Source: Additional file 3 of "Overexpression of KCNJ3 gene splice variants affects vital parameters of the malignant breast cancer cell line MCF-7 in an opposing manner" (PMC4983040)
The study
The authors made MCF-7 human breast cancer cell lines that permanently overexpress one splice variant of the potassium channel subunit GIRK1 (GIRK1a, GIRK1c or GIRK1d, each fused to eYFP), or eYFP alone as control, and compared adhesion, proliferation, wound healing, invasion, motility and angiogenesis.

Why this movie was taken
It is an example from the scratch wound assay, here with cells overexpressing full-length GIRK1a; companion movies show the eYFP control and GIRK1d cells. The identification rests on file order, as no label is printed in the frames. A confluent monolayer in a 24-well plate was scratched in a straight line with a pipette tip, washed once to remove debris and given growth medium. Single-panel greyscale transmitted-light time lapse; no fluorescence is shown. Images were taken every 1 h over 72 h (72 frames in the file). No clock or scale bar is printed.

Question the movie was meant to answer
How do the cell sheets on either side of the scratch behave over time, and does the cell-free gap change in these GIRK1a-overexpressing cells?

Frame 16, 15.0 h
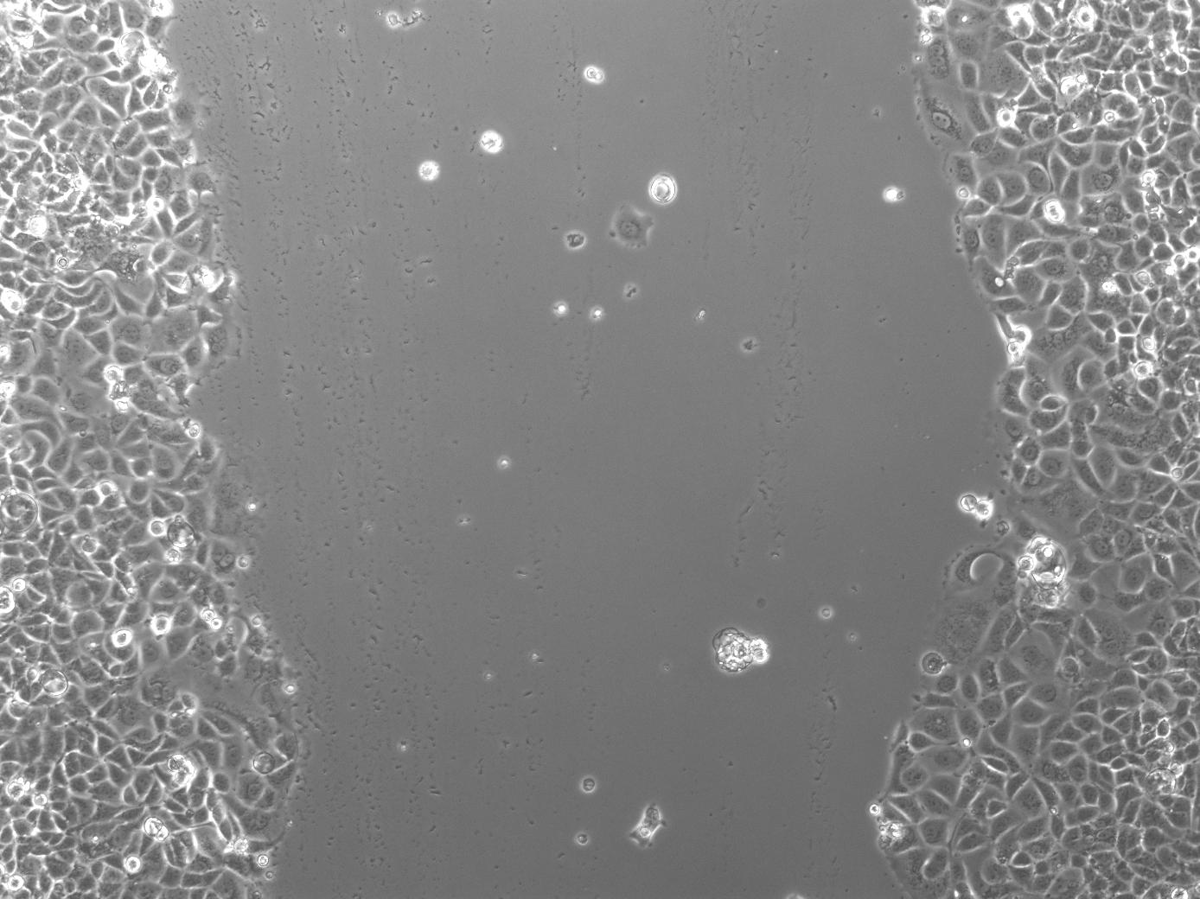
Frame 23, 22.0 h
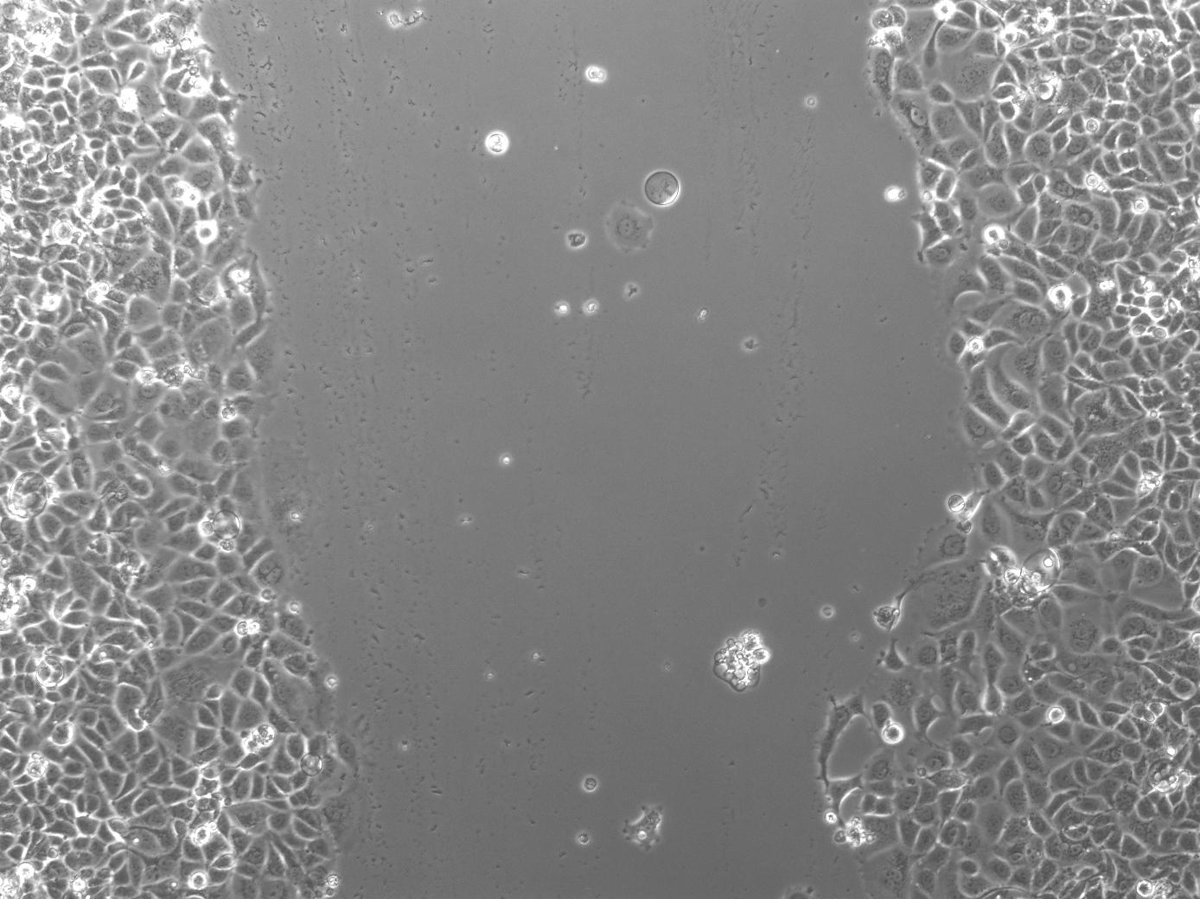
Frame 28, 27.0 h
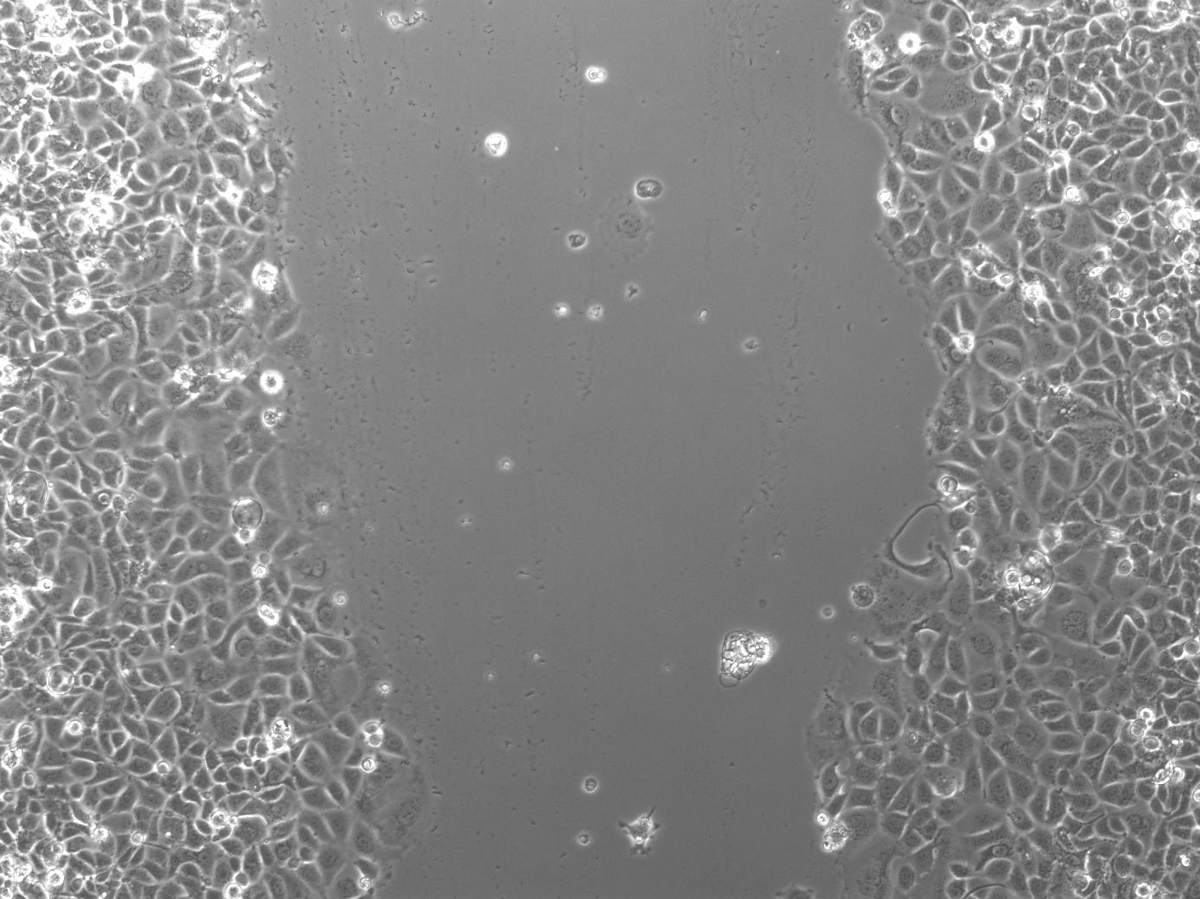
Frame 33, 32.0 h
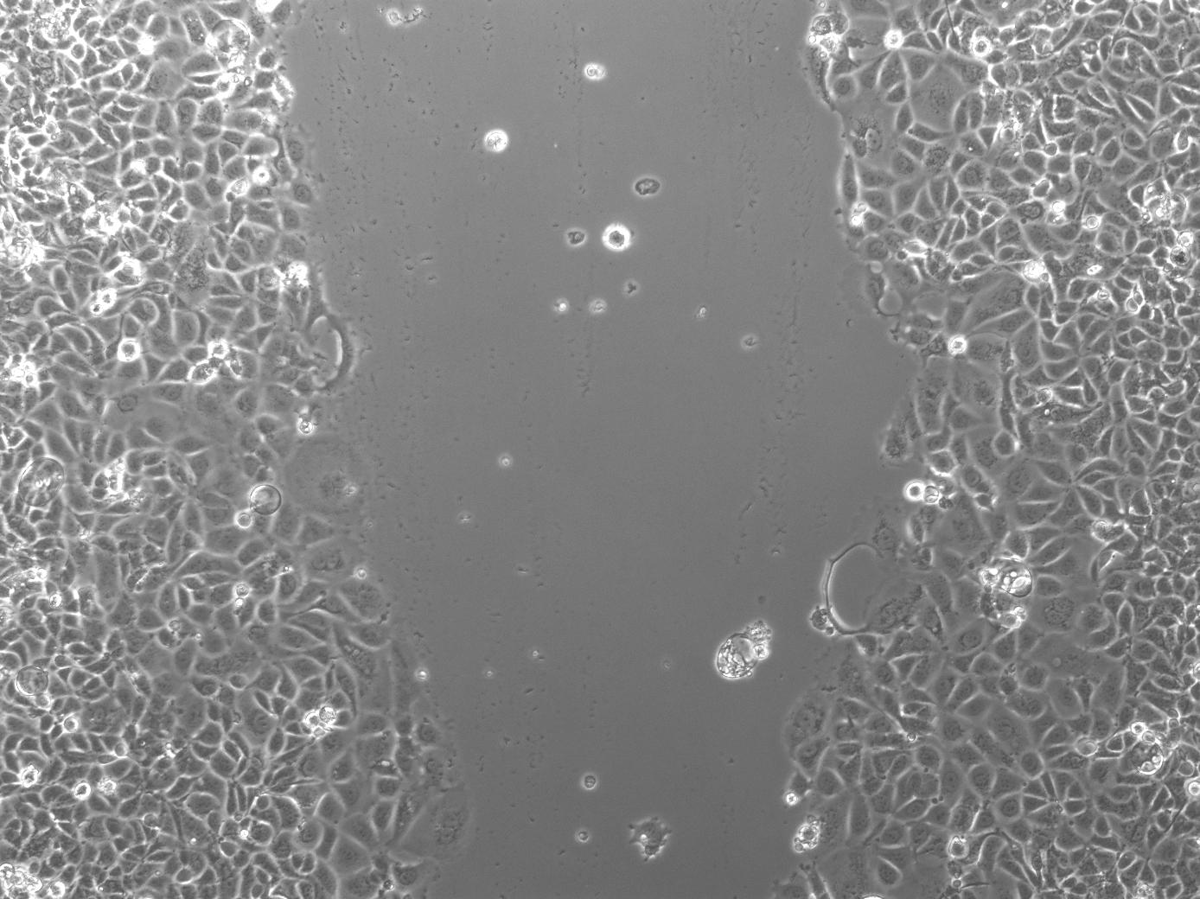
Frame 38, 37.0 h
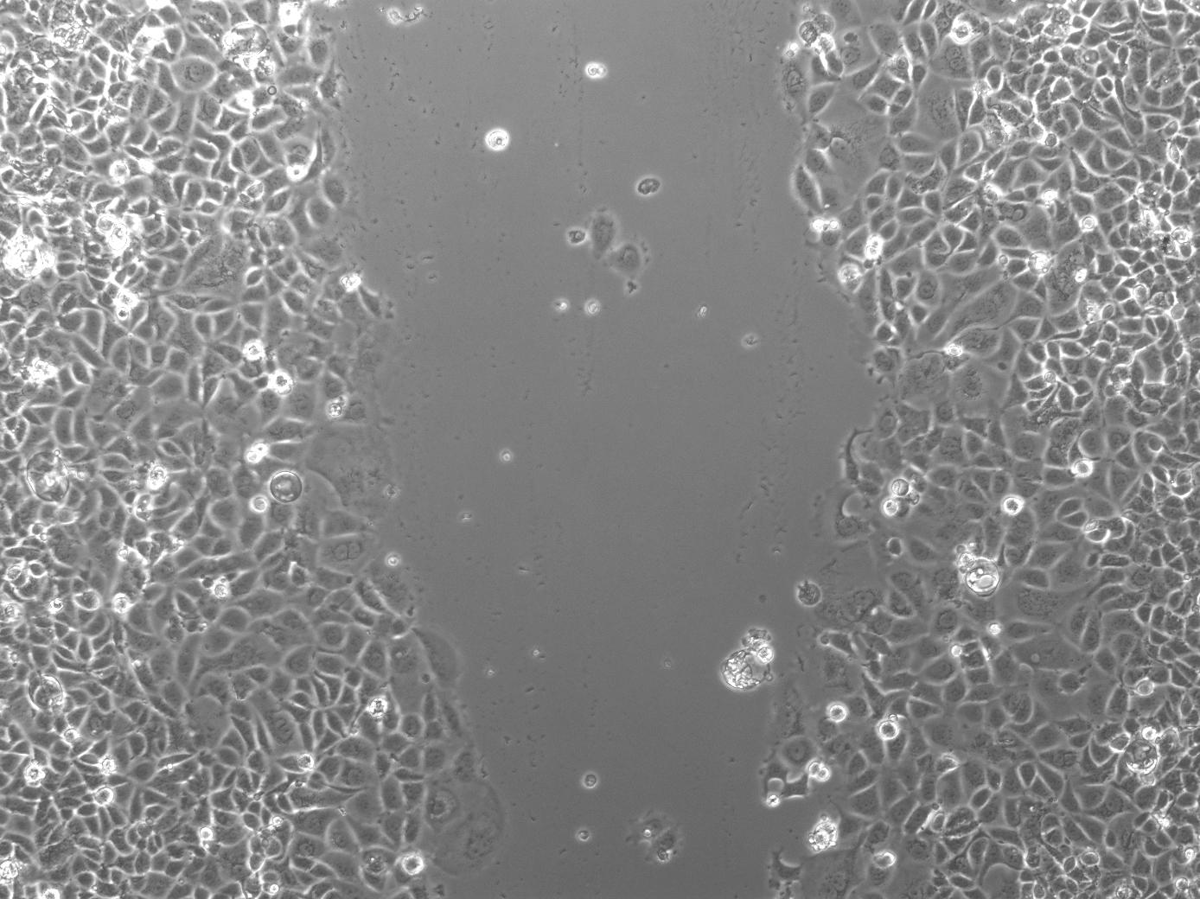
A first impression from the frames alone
Flat cells collapse within an hour into anchored crescents and often re-spread. Seen: broad cells become thin arches with smooth concave edges, the arch ends staying in place, and many are flat again 1-3 h later. A colony cell with no sheet pulling on it goes flat, crescent, then flat over frames 47-51, so follower tension is not required. Collapses become more frequent late in the movie. Known: a burst of myosin contraction between retained adhesions can produce concave arcs. Inference: these cells undergo reversible whole-cell contraction that closure tolerates. The notes report similar arches in the eYFP control, so extra GIRK1a is not needed, but its effect on frequency is unknown. Cell-volume change or accumulated light stress are alternatives.

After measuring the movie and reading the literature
Flat breast cancer cells collapse into crescents, then re-spread
In these films, thin spread-out breast cancer cells repeatedly let go of the dish along one smooth curved edge, shrink to a crescent held at its tips, and usually cover much of the bared patch again within three hours, and one cell touching no other spread cell did this three times.

What cannot be tested here comes first: no file has myosin, Rho or adhesion readouts, inhibitors, lower light or minute-scale frames. The cause of these collapses is therefore open. What follows is what is seen.

Thin, spread MCF-7 cells at the wound edge lose a broad area along one smooth concave front, remain as a crescent held at its tips, and spread again. One border cell is flat at frame 20, arched at 21 and flat by 24; another leaves a thin cable before refilling; a colony cell does it twice. Clean pockets have the texture of bare dish, not cell; three pockets near debris or halos were not clean enough to tell.

In three wound movies, labelled by eye in shuffled order, I counted 21 events in the main movie, 19 in the eYFP control and 1 in GIRK1d. Half the bared patch was covered again within 3 h in 16 of 20 and 11 of 14 followed cases. The GIRK1d count is too low, since an obvious event was missed. The late increase is not significant per cell area in the main movie.

The first reader's strongest inference was that follower tension is not needed. The first colony collapse is weak evidence, as it began against a sister cell. A better case lies in the GIRK1a motility movie: a cell touching no other spread cell collapses three times in about nine hours, each time from an edge facing open dish, re-spreading between. It is one cell, and it carries sticky round bodies that may matter. In a random sample from that movie, about 8 of 24 detections were flat-to-arc; about 5 opened at a free edge, about 3 beside other cells, and none clearly inside a cell. Contacts therefore contribute to some.

Against generality, 0 of 24 sampled detections in the eYFP motility movie were clear cases, although one eYFP cell there is unmistakable, taking about 80 minutes and not fully recovering. Extra GIRK1a is not required. Whether it changes frequency is open: the motility pair suggests it, the wound pair does not, and there is one movie per condition.

Figs 5, 7 and 8, the supplement and the text report rates, not this behaviour. Abrupt retraction in fibroblasts and resealing toxin-induced holes in endothelium are the nearest results opened. I judge this a real, undescribed example of a familiar kind: one-sided edge retraction with re-spreading. That it contributes to the velocity bursts in Fig. 7a is inference.

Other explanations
1. Junction failure or neighbour pull. Seen at contacts (a check f31; a check f66-67; about 3 of 8); cannot explain the isolated cell. About 0.35 as trigger of a sizeable share.
2. Transcellular hole inside one cell. For: oval f49 and thin rims f27, f33-34 at 1 h. Against: 0 of 8 clear at 20 min. About 0.1 for a minority.
3. Vacuole. Clean pockets match bare dish and open onto the gap. About 0.03.
4. Other cells moving in. The isolated cell is followed frame to frame. About 0.02 as a general explanation.
5. Mitotic rounding. Explains many raw detections, especially eYFP motility, and was excluded; the isolated cell re-spread without dividing. Under 0.1.
6. Light or culture stress, or drag from attached round bodies (the isolated cell carries two to three; several main-movie cells touch one). Untested. About 0.25 as contributor.
7. GIRK1a needed: excluded, since eYFP cells do it. GIRK1a changing the frequency: open. Motility samples differ (about 8 versus 0 of 24), wound movies do not (21 versus 19 events); one movie each, unblinded sampling, different focus and density.

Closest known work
Nearest opened: PMC5490010 (passages): toxin-treated endothelial cells open round holes of about 10 micrometre radius, rimmed by an actomyosin cable and resealed by lamellipodia-like extensions. Same: round bare pocket and resealing. Differs: toxin-induced, within one cell; here no toxin was reported, and sampled openings start at edges or contacts.
PMC10881163 (opened in passages): fibroblasts retract irregularly and abruptly, rather passively by adhesion release. Same kind of event; differs in being a narrow tail rather than a broad arc between two tips.
PMC8391736 (abstract): invaginated actin arcs and myosin II in U2OS. PMC13469578 (abstract): holes in monolayers from collective motion.
Left as new: only the repeated collapse and re-spread of flat MCF-7 cells, including an isolated one. Not found in checks, which cover titles and abstracts only.

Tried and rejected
Raw bared-patch counts: dominated by debris, mitosis and, in the GIRK1a motility movie, a stage jump at f77. Late rise: not significant per area. Rates between lines: one movie each; specks in the GIRK1d dish and the missed f62-63 event make its count too low. The wound and motility comparisons disagree. Vacuole: rejected on clean-patch texture, although three hole patches were not clean. My earlier statement that both motility movies show it frequently was wrong for eYFP (0 clear of 24). Transcellular holes: lowered after 0 of 8 at 20 min.

